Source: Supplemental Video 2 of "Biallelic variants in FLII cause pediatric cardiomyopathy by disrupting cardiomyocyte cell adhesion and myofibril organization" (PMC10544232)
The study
The authors found variants in both copies of FLII in children with early-onset dilated cardiomyopathy. They introduced matching changes into zebrafish flii by genome editing and examined the hearts of the larvae.

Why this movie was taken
It is one of three movies (Videos 2-4) cited for high-speed imaging of the beating heart at 120 hours post-fertilisation. The matching figure shows flii wild type, flii S449fs/R1158W and flii R1230C/R1230C, in that order, so this is probably the wild type, but the caption gives no genotype. Single bright-field panel with no fluorescent marker; grey levels show tissue only. The living larva was anaesthetised with Tricaine, mounted ventrally in agarose, and treated to prevent pigmentation. The methods state 150 frames per second for 10 s; this file contains many repeated frames, so its real frame interval is uncertain. No clock or scale bar is visible. The ventricle outline was measured at its fullest and most contracted.

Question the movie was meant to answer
How does the ventricle beat in this larva, in rate, rhythm and size change per beat?

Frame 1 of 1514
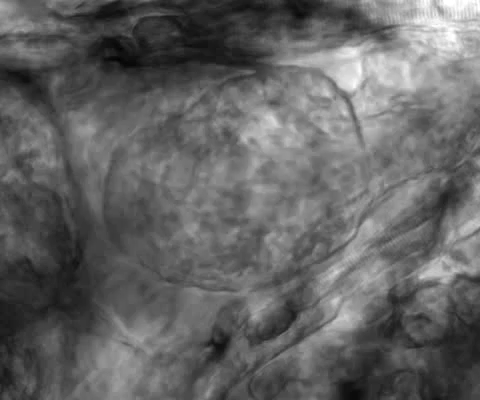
The larval heart at 120 hours post-fertilisation is a two-chambered pump: the atrium fills the ventricle through a valve, and the ventricle ejects into the outflow tract. From other work, pacemaker cells at the venous pole start each beat. The action potential spreads through coupled cardiomyocytes, calcium enters and is released inside them, and the sarcomeres shorten. Flii is a gelsolin-family protein that binds actin, so faulty Flii could plausibly weaken the contractile lattice and leave a large chamber that empties poorly. The movie tests this through the ventricle's rate, rhythm and size change per beat. This larva is probably the wild-type reference, and Tricaine, which blocks sodium channels, may itself slow the heart.

The large rounded chamber, most likely the ventricle, is distended and close to its fullest. Its thin wall bows outward, while the mottled interior probably combines blood cells with trabecular muscle, seen in overlapping depth. Its contents look smeared rather than settled, and clear space already separates part of the upper wall from the neighbouring tissue, so the chamber may just be turning from filling to contraction; one frame cannot establish the phase. The striped fibres alongside are skeletal muscle, whose sarcomeres give a relatively still reference against which wall motion can be judged.

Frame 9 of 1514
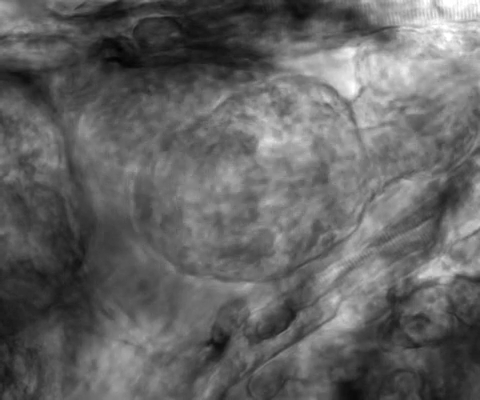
The ventricle is in systole: its cardiomyocytes are shortening together and the wall is closing on the blood inside. The free wall facing away from the bright gap moves in furthest, and the upper and lower walls draw in as well, so the chamber loses roughly a tenth of its length and width. The upper wall pulls further from the tissue above it, which supports reading the first frame as a nearly full ventricle starting to contract. The wall beside the bright gap barely shifts, so most of the length is lost at the free end. Inward motion continues across the whole interval without reversing, as expected for a coordinated contraction.

Ejection probably shows beyond the gap. The structure there, most likely the bulbus arteriosus, bulges toward the adjacent muscle while the ventricle shrinks, as an elastic outflow chamber would when it takes up blood. In fish the bulbus is compliant and non-contractile, and it shields the gill capillaries from pulse pressure (PMC8596013). Peak contraction cannot yet be identified, and the uncertain frame interval prevents a speed estimate.

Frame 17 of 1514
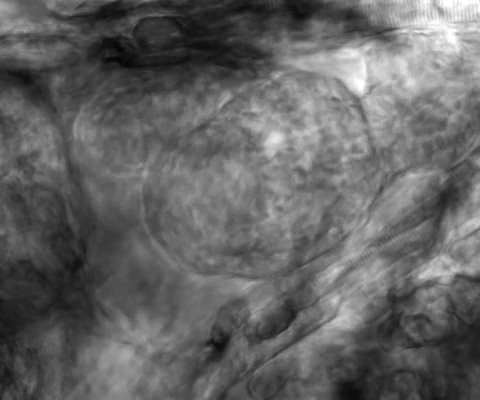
The ventricle has nearly stopped shrinking and is probably at or close to end-systole, when its sarcomeres have little shortening left. The free wall still moves inward, slowing through the interval, but the opposite wall now shifts outward beside the bright gap by almost as much, and the height barely changes. Most of the motion is therefore displacement of the whole chamber toward the presumed outflow. The bulbus edge moves back at the same time, so the bulbus is probably recoiling and passing blood onward, which would let the ventricle's outflow end follow it.

A second rounded wall sharpens behind the free wall and edges outward, away from the ventricle. It is probably the atrium, filling as the ventricle shortens; in other larval hearts ventricular systole overlaps atrial filling. Its change could also come partly from moving into focus.

Beyond the outflow side, a packed mosaic of rounded profiles appears, probably blood cells slowing in the bulbus. The ventricle's contents also look sharper, consistent with slowing blood, but no cell can be followed across. Without visible re-expansion, this cannot be confirmed as the fullest contraction.

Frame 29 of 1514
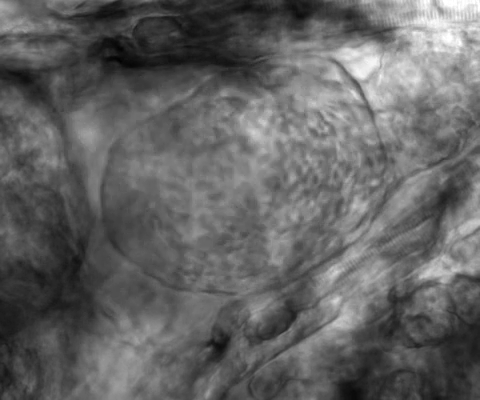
The ventricle has relaxed and refilled, most likely driven by atrial contraction. At first the free wall holds its contracted position while the lower wall eases outward, then most of the expansion comes in one fast burst that blurs the chamber before it settles. The presumed atrial wall disappears in that burst, and clear space, probably pericardial fluid, occupies its place. This strengthens its identification as an atrium emptying into the ventricle, although loss of focus could contribute. Underneath, falling calcium would release the ventricular cross-bridges, letting the incoming blood stretch the wall.

Visible re-expansion places the fullest contraction near the previous frame. By eye, the ventricle was then about a fifth shorter and a seventh narrower than now, a rough single-beat estimate.

Small rounded profiles, probably blood cells, now appear sharply toward the outflow side of the ventricle, suggesting that inflow has slowed. The packed mosaic beyond has faded, consistent with blood moving onward, but its path is unresolved. Rate and rhythm still need further beats.

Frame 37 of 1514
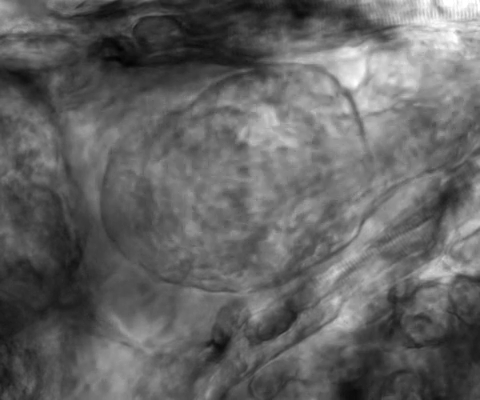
The ventricle has begun its next contraction and is probably already ejecting. After a brief pause at full size, with the blood-cell profiles still sharp, its wall on the outflow side draws inward and the upper wall peels away from the overlying tissue. The free wall holds or bulges slightly outward, so shortening shows first near the outflow. Early pressure may load the free wall before it moves, although rocking of the whole heart could contribute.

Cells nearest the outflow smear and lose their outlines as that wall moves, consistent with blood accelerating. The bulbus begins to bulge at the same moment, its near end moving toward the ventricle while its lower edge presses toward the adjacent muscle. Edges moving apart suggest a chamber filling with blood, which rocking alone would not easily produce. A thin line now runs from the ventricle's wall into the bulbus; it could be an open valve leaflet, but the valve cannot be identified with confidence.

The nearly matching early-systolic states at frame 1 and now suggest a cycle of roughly 36-38 file frames. Read at 150 frames per second, that would be about 240 beats per minute, fast for this stage, so rate needs a trustworthy interval.

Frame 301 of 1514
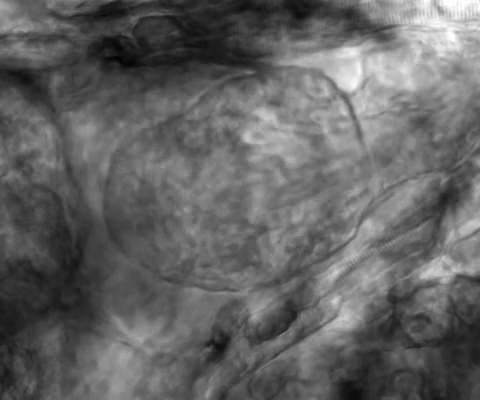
The ventricle is repeating the same contraction and refilling with no visible loss of function, returning to early systole with its free wall slightly inward. Resting size matches the earlier beat, and the fullest-to-smallest change is again about a fifth in length and a seventh in width by eye. Such repeatability suggests stable electrical activation and calcium cycling, with each contraction meeting a similar filling load.

The ventricle shortens over roughly half the cycle, refills in a burst lasting about a quarter or less, and then pauses briefly near full size. The presumed atrium swells during ventricular shortening and vanishes during that burst, which strengthens the case for alternating chambers.

The cycle lasts about 37.5 file frames, and seven nearly identical beats separate frame 37 from now. At 150 frames per second this gives roughly 240 beats per minute; repeated frames leave the true rate uncertain.

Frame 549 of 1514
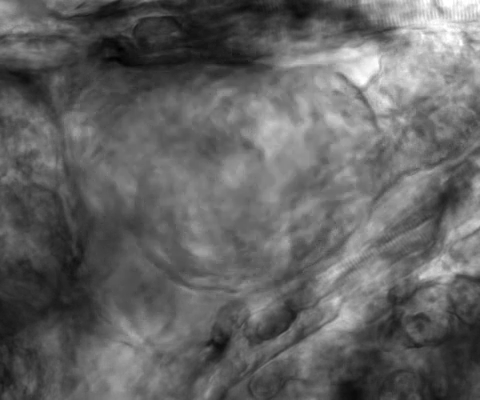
The ventricle is caught in its rapid refilling burst, and the heart is keeping a steady beat with no visible dilation or weakening. The presumed atrium bulges behind the free wall while the ventricle is smallest, then its outline is lost as blood blurs the ventricular interior and doubles the lower wall's edge. Atrial contraction is probably driving this inflow. Packed rounded profiles, probably blood cells, then settle against the ventricle's outflow side; their texture smears as systole begins, and a similar mosaic lies beyond that wall by end-systole. This supports onward ejection, though no cell can be followed.

The ventricle again shortens by about a fifth and narrows by about a seventh. If its depth changes like its width, it would eject roughly 40% of its volume per beat, a rough guess.

The beats since frame 301 keep the same spacing of about 37.5 file frames. That supports regular pacing, although the true rate remains uncertain.

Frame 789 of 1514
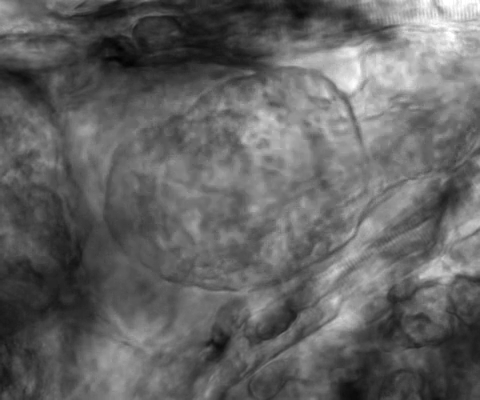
The ventricle is in early systole, still beating in the same pattern with no visible dilation or weakening. Its wall again shortens by about a fifth and narrows by about a seventh, so calcium cycling, contractility and filling load all appear steady.

Filling seems to depend mainly on the atrium. As the ventricle starts to relax, its lower wall eases outward while the free wall stays drawn in and the atrium stays swollen. The ventricle then blurs, and the atrial outline is gone once it is full. In other larval zebrafish, atrial contraction likewise supplies most ventricular inflow. Crowded oval profiles, probably nucleated red blood cells, come to rest in the outflow half, then lose definition as contraction starts. The outflow-side wall again moves before the free wall, although whole-heart rocking remains possible.

The early-systolic states at frame 301 and now fit thirteen beats of about 37.5 file frames. That supports a regular rhythm, though not every beat is shown; at 150 frames per second it would mean about 240 beats per minute, still provisional.

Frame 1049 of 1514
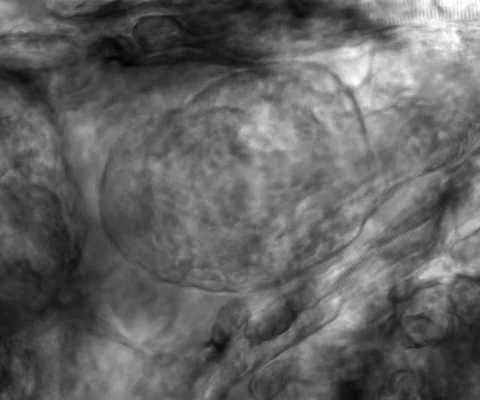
The ventricle is entering systole again, with no visible sign of dilation or weakening. Its free wall sits slightly further out than at frame 789, most likely because this contraction has only just begun. The outflow-side wall has already drawn in and the upper wall has peeled away while the free wall still holds, so this order recurs, although rocking could still contribute.

The chamber again shortens by roughly a sixth to a fifth and narrows by about a seventh. The free wall then stays drawn in briefly beside the swollen atrium, probably while cross-bridges are releasing before inflow begins. Refilling follows in a blur lasting under a quarter of the cycle, and the atrial outline is lost. Crowded blood-cell profiles reappear first near the outflow, then spread through the chamber, suggesting that inflow reaches that end before slowing.

Seven beats separate frame 789 from now, and with the slightly earlier phase allowed for they still last about 37.5 file frames each, supporting stable pacing; the true rate remains uncertain.

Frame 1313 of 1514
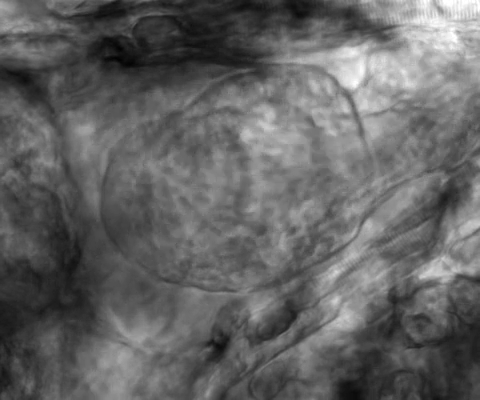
The ventricle is again in early systole, and its size, shape and order of movement match frame 1049, so it shows no sign of dilation, weakening or a changed beating pattern. Its wall on the outflow side has begun to draw in while the free wall still sits near full extent. By eye the chamber again shortens by roughly a sixth to a fifth, with a smaller narrowing.

The ventricle does not empty completely. Near its smallest, elongated dark profiles sharpen in its outflow half and hold almost the same place while the atrium is swollen. They are probably slowed residual blood cells, although compacted trabecular muscle could look similar. Atrial inflow then blurs the chamber, and a denser cell texture fills the outflow half before smearing as contraction starts.

Seven beats fit this interval, and 27 beats of about 37.5 file frames fit the span since frame 301. Beat-to-beat spacing stays within about a frame of that value, which favours steady pacemaker activity; about 240 beats per minute still assumes 150 frames per second.

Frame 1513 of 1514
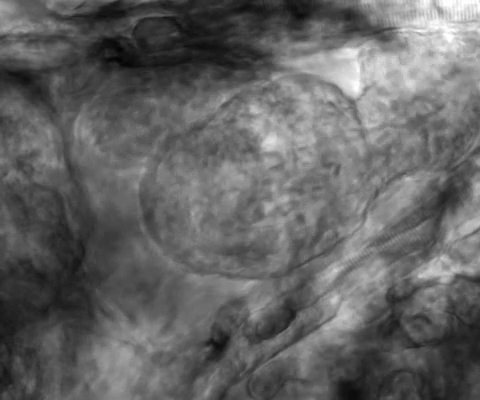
The ventricle is close to end-systole, completing one more beat like the earlier ones. Its free wall stayed out through a brief pause at full size, then drew in quickly and is now slowing, probably as the sarcomeres near the end of their shortening. The presumed atrium is swollen behind it, and rounded profiles beyond the outflow wall fit ejected blood cells. Elongated dark profiles remain inside, supporting incomplete emptying.

Since frame 1313 the chamber has shortened and narrowed by less than a full beat's change, because contraction had already begun at that frame and is not quite complete now. Measured from fullest to smallest, the ventricle's outline loses about 30% of its area per beat, which keeps roughly 40% ejection plausible if depth follows width. Early-systolic states fit five more beats of about 37.5 file frames, with no sign of dilation, weakening or rhythm change.

The file's 1,514 frames nearly match 10 s at 150 per second, which favours about 240 beats per minute if repeated frames preserve real timing. The steady beat fits a wild-type reference but cannot establish genotype.

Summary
The larval heart alternates two pumps: the presumed atrium swells while the ventricle shortens, then its outline disappears as the ventricle refills. From other work, each beat starts with a pacemaker action potential, and calcium release makes the sarcomeres shorten. The ventricle is full near frame 29, in early systole at frames 1, 37, 301, 789, 1049 and 1313, entering its refilling burst at frame 549, and near end-systole at frames 17 and 1513.

Systole takes roughly half the cycle. As it starts, the wall on the outflow side draws in and the presumed bulbus arteriosus bulges, which fits ejection; the bulbus then recoils while the free wall is still moving in. Relaxation begins at the lower wall, but about nine tenths of the ventricle's outline area returns later, mostly in a burst lasting roughly an eighth of the cycle. A brief pause follows. Blood-cell profiles crowd the outflow half as filling ends and smear as contraction starts.

About 40 beats follow one another at 37.5 file frames each, varying by about 0.3 frame, with nearly constant size of excursion. The ventricle shows no dilation, weakening or missed beat, so electrical activation, calcium cycling and filling load were probably steady.

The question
The movie answers this partly. Rhythm is clear: every beat is regular, with no pause or alternation. Rate is provisional. About 40 beats in 1,514 frames means about 240 per minute if the file spans 10 s. That is above the roughly 190 per minute reported for other larvae at 5-7 days (PMC11413934). Read at the same 150 frames per second, the larvae in Videos 3 and 4 beat at about 210 and 230 per minute, so a high rate is not unique to this animal, but the shared timing assumption leaves it uncertain.

From fullest to smallest, the ventricle shortens by a sixth to a fifth and narrows by about a seventh, and its outline loses about 30% of its area. That suggests roughly 40% ejection if depth follows width. Genotype and any effect of flii cannot be judged from this movie alone.

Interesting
1. The outflow-side wall moves inward about four file frames, a tenth of a cycle, before the free wall (frames 34-38), and the presumed bulbus bulges with it. Ejection may therefore begin while the free wall still holds. Pressure loading of the free wall, activation order or a push from the filling bulbus could explain the order; rocking alone would not easily move the bulbus edges apart. In Video 4 the ventricle's base also moves in as the bulbus swells and back out as it recoils, but there a side wall moves earlier. Confidence is moderate for bulbus filling and low for the cause; voltage or calcium imaging with three-dimensional wall tracking would separate these.

2. Most ventricular filling comes in one burst as the atrium's outline disappears (frames 24-28 and 549), so output may depend heavily on atrial contraction. This agrees with other larvae, in which the ventricle widened little until the atrium contracted (PMC8771564). Confidence is moderate, since focus change could exaggerate the atrial change. Labelled red cells, with optogenetic silencing of the atrium, would test it.

3. Elongated dark profiles stay inside the ventricle near end-systole (frames 1297, 1513). They could be residual blood cells, indicating a reserve volume, or compacted trabeculae. Confidence in incomplete emptying is fairly high, because the chamber remains large, but low in the profiles' identity. Separate red-cell and myocardial reporters with light-sheet imaging would resolve it and give true volumes.

